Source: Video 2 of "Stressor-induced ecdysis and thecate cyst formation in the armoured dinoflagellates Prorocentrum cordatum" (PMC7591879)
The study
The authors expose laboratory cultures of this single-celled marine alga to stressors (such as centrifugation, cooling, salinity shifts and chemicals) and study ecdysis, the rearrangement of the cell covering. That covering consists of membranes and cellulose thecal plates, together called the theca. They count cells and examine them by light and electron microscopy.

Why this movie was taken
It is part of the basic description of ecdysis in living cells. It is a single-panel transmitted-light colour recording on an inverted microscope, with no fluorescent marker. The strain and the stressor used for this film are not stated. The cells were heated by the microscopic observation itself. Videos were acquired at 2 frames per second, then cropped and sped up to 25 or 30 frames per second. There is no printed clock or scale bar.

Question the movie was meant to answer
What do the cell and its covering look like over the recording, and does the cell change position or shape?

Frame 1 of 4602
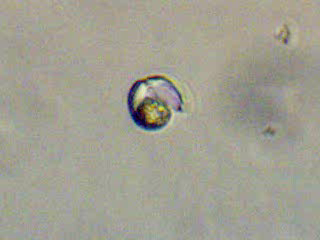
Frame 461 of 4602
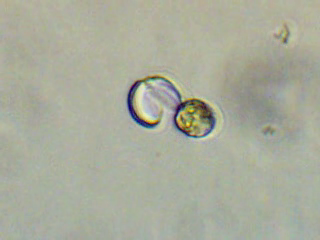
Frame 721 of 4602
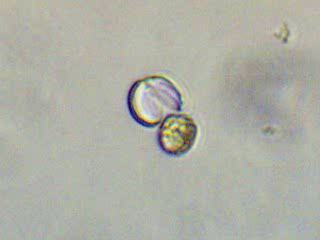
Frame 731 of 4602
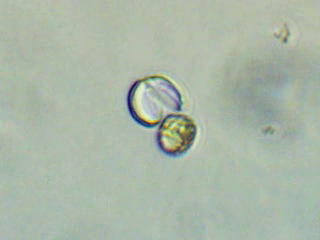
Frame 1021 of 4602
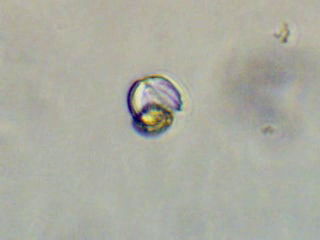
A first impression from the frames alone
The ecdysed cell progressively separates in height from its theca but stays beside it laterally. In frames 1-731 the protoplast and theca are sharp together. By 1315-1731 the cell is soft while the theca is sharp. Refocusing onto the cell at 1741, 2321 and 2701 blurs the theca and second cell more each time, with widening halos. A stage or focus drift common to everything cannot create this relative offset, so the cell has probably risen off the plane where the theca and second cell lie. The individual notes treat these as separate refocusing events and miss the trend. It matters because later 'contact' with a valve tip may be projection only. Rim adhesion then becomes unlikely, and the lateral confinement needs another cause: a slack mucus or membrane thread, aimless weak motility, or local flow. Heating or loss of the dense plates could also aid lift; that is a guess.

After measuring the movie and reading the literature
Freshly moulted alga rises yet stays beside shell
In one film, an alga that had just left its old shell moved up out of the shell's plane in the water, yet stayed within about a shell's width of it sideways, even while one clump of debris was carried past by a slow current.

A dinoflagellate that has just left its shell would be expected to swim away. In this film one cell goes up but hardly goes away. What is missing comes first: there is no z-stack, no visible thread, no scale and no second cell, so the cause of either behaviour is untested.

The first reader's main observation holds for 1 of 1 cell. Cell and theca start in one focal plane; by 1313-1729 the cell is soft over a sharp theca. At 3 of 3 later refocusings on the cell, the fixed particle loses sharpness (9.8, 8.1, 6.1, 4.6) and the second cell's halo widens (19, 23.5, 27, 32 px). Other indices are less tidy: theca sharpness drops clearly at only one step, and second-cell sharpness at two. Softening before refocusing, and opposite changes in cell and surroundings, argue against drift or arbitrary focus.

A simulated refractile sphere is bright-centred when nearer the lamp and dark-centred when nearer the objective. The ecdysed cell shows the first pattern, the second cell the second, so on this inverted microscope the cell is probably above the theca.

Corrections: the rise is stepwise, focus partly returned at 2297-2313, and no further rise is seen after ~2705. Part of the late blur is double exposure of a rocking cell. Depth is too uncertain to exclude contact with the top of the theca, so the dismissal of adhesion is too strong.

Why does it stay beside the theca? Debris gives a flow marker: 24 of 24 linked tracks move the same way, with none from randomised controls. But these are few objects, nearly all after frame 3000, and only one raft passes slowly near the cell, about 40 px away at ~1 px/frame, sharpest as it passes. The cell meanwhile barely moves, mostly the other way. This makes confinement by flow unlikely. It favours a loose hold (45%) only slightly over unaided station-keeping (40%). No thread was found, though the search was weak, and no flow could be measured early on.

The paper reports only slow motility from heating; Figures 1, 4, 10, 11 and 12 show no tracks, heights or tether. Flagellar attachment to mucus is known in related Prorocentrum, and P. cordatum makes mucus traps, but in shelled, feeding cells. An unsnagged raft argues against a full trap here.

Video 1 shows a cell pausing by the valve tips but no height change. The rise is ordinary slow swimming, most likely; the retention is a small lead from one cell.

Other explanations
1. Operator chose different levels with constant height difference (7%). Against: both sharp together at 1-721; cell softened before the first refocus.
2. Common stage/focus drift (2%). Against: cell and the other objects change in opposite sense.
3. Theca, particle and second cell all sank (3%). Against: they keep x,y and share focus throughout.
4. Local flow confines the cell (5%). Against: 24 of 24 tracks go one way. For: a sheltered or slower layer at the cell's exact position is not excluded.
5. Untethered weak swimming/station-keeping (40%). For: authors report slow motility; no thread seen; the flow test covers only part of the film. Against: needs near-cancellation of a ~1 px/frame drift.
6. Direct contact with the top of the theca (15%; one form of being held). The reader calls rim adhesion unlikely; the low depth estimate does not exclude it. Against: a lateral gap near 3545-3681.
7. Large mucus trap (8%). For: P. cordatum makes ~120 µm traps where cells rotate or jump; a second cell swims in and stops at 1665-1681. Against: the raft passes unsnagged, no particle-coated sphere is seen, the second cell stops in the theca's plane.
8. Lift from heating or from losing dense plates: untested; unlikely alone.
(Rivals 1-3 concern the rise; 4-8 the retention, and overlap.)

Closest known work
Nearest: PMC10384473 (opened). P. cordatum makes mucus traps and rotates/jumps in them; rotating P. pervagatum cells are attached to the trap by the longitudinal flagellum. Same: species and a retained, jerky cell. Differs: thecate feeding cells, visible traps, no ecdysis. Left as new: a possible hold on a just-ecdysed cell beside its theca, seen once, mechanism unseen.

PMC7591879 (source, opened): same film; slow motility and new flagella only.
PMC8921327 (opened): P. cf. balticum hauls its mucosphere by the longitudinal flagellum; other species and context.
PMC4178496 (opened): ecdysed and DCB spheroplasts of P. minimum (= P. cordatum); DCB spheroplasts regain motility; no post-shedding tracking in passages read.
PMC9959387 (opened, review): ecdysis and return of motility; no tether or height in passages read.
PMC8596432 (opened): cell densities in Scrippsiella; relevant to sinking only.

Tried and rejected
- Core/whole-cell sharpness as height read-out: confounded by lensing and rocking; used profile and halo instead.
- MSD against Brownian motion: superdiffusive at lags to ~500 frames, but no scale bar and smoothed centroids; not used.
- Stage medians for thread or mucus shell: none seen; weak test, no positive control for a fine thread.
- First debris detector: flooded by out-of-focus passers-by. Relinked and repeated with a randomised control.
- Flow before frame 2433: not established by the tracker (0 tracks).
- Absolute depth: wide range only.

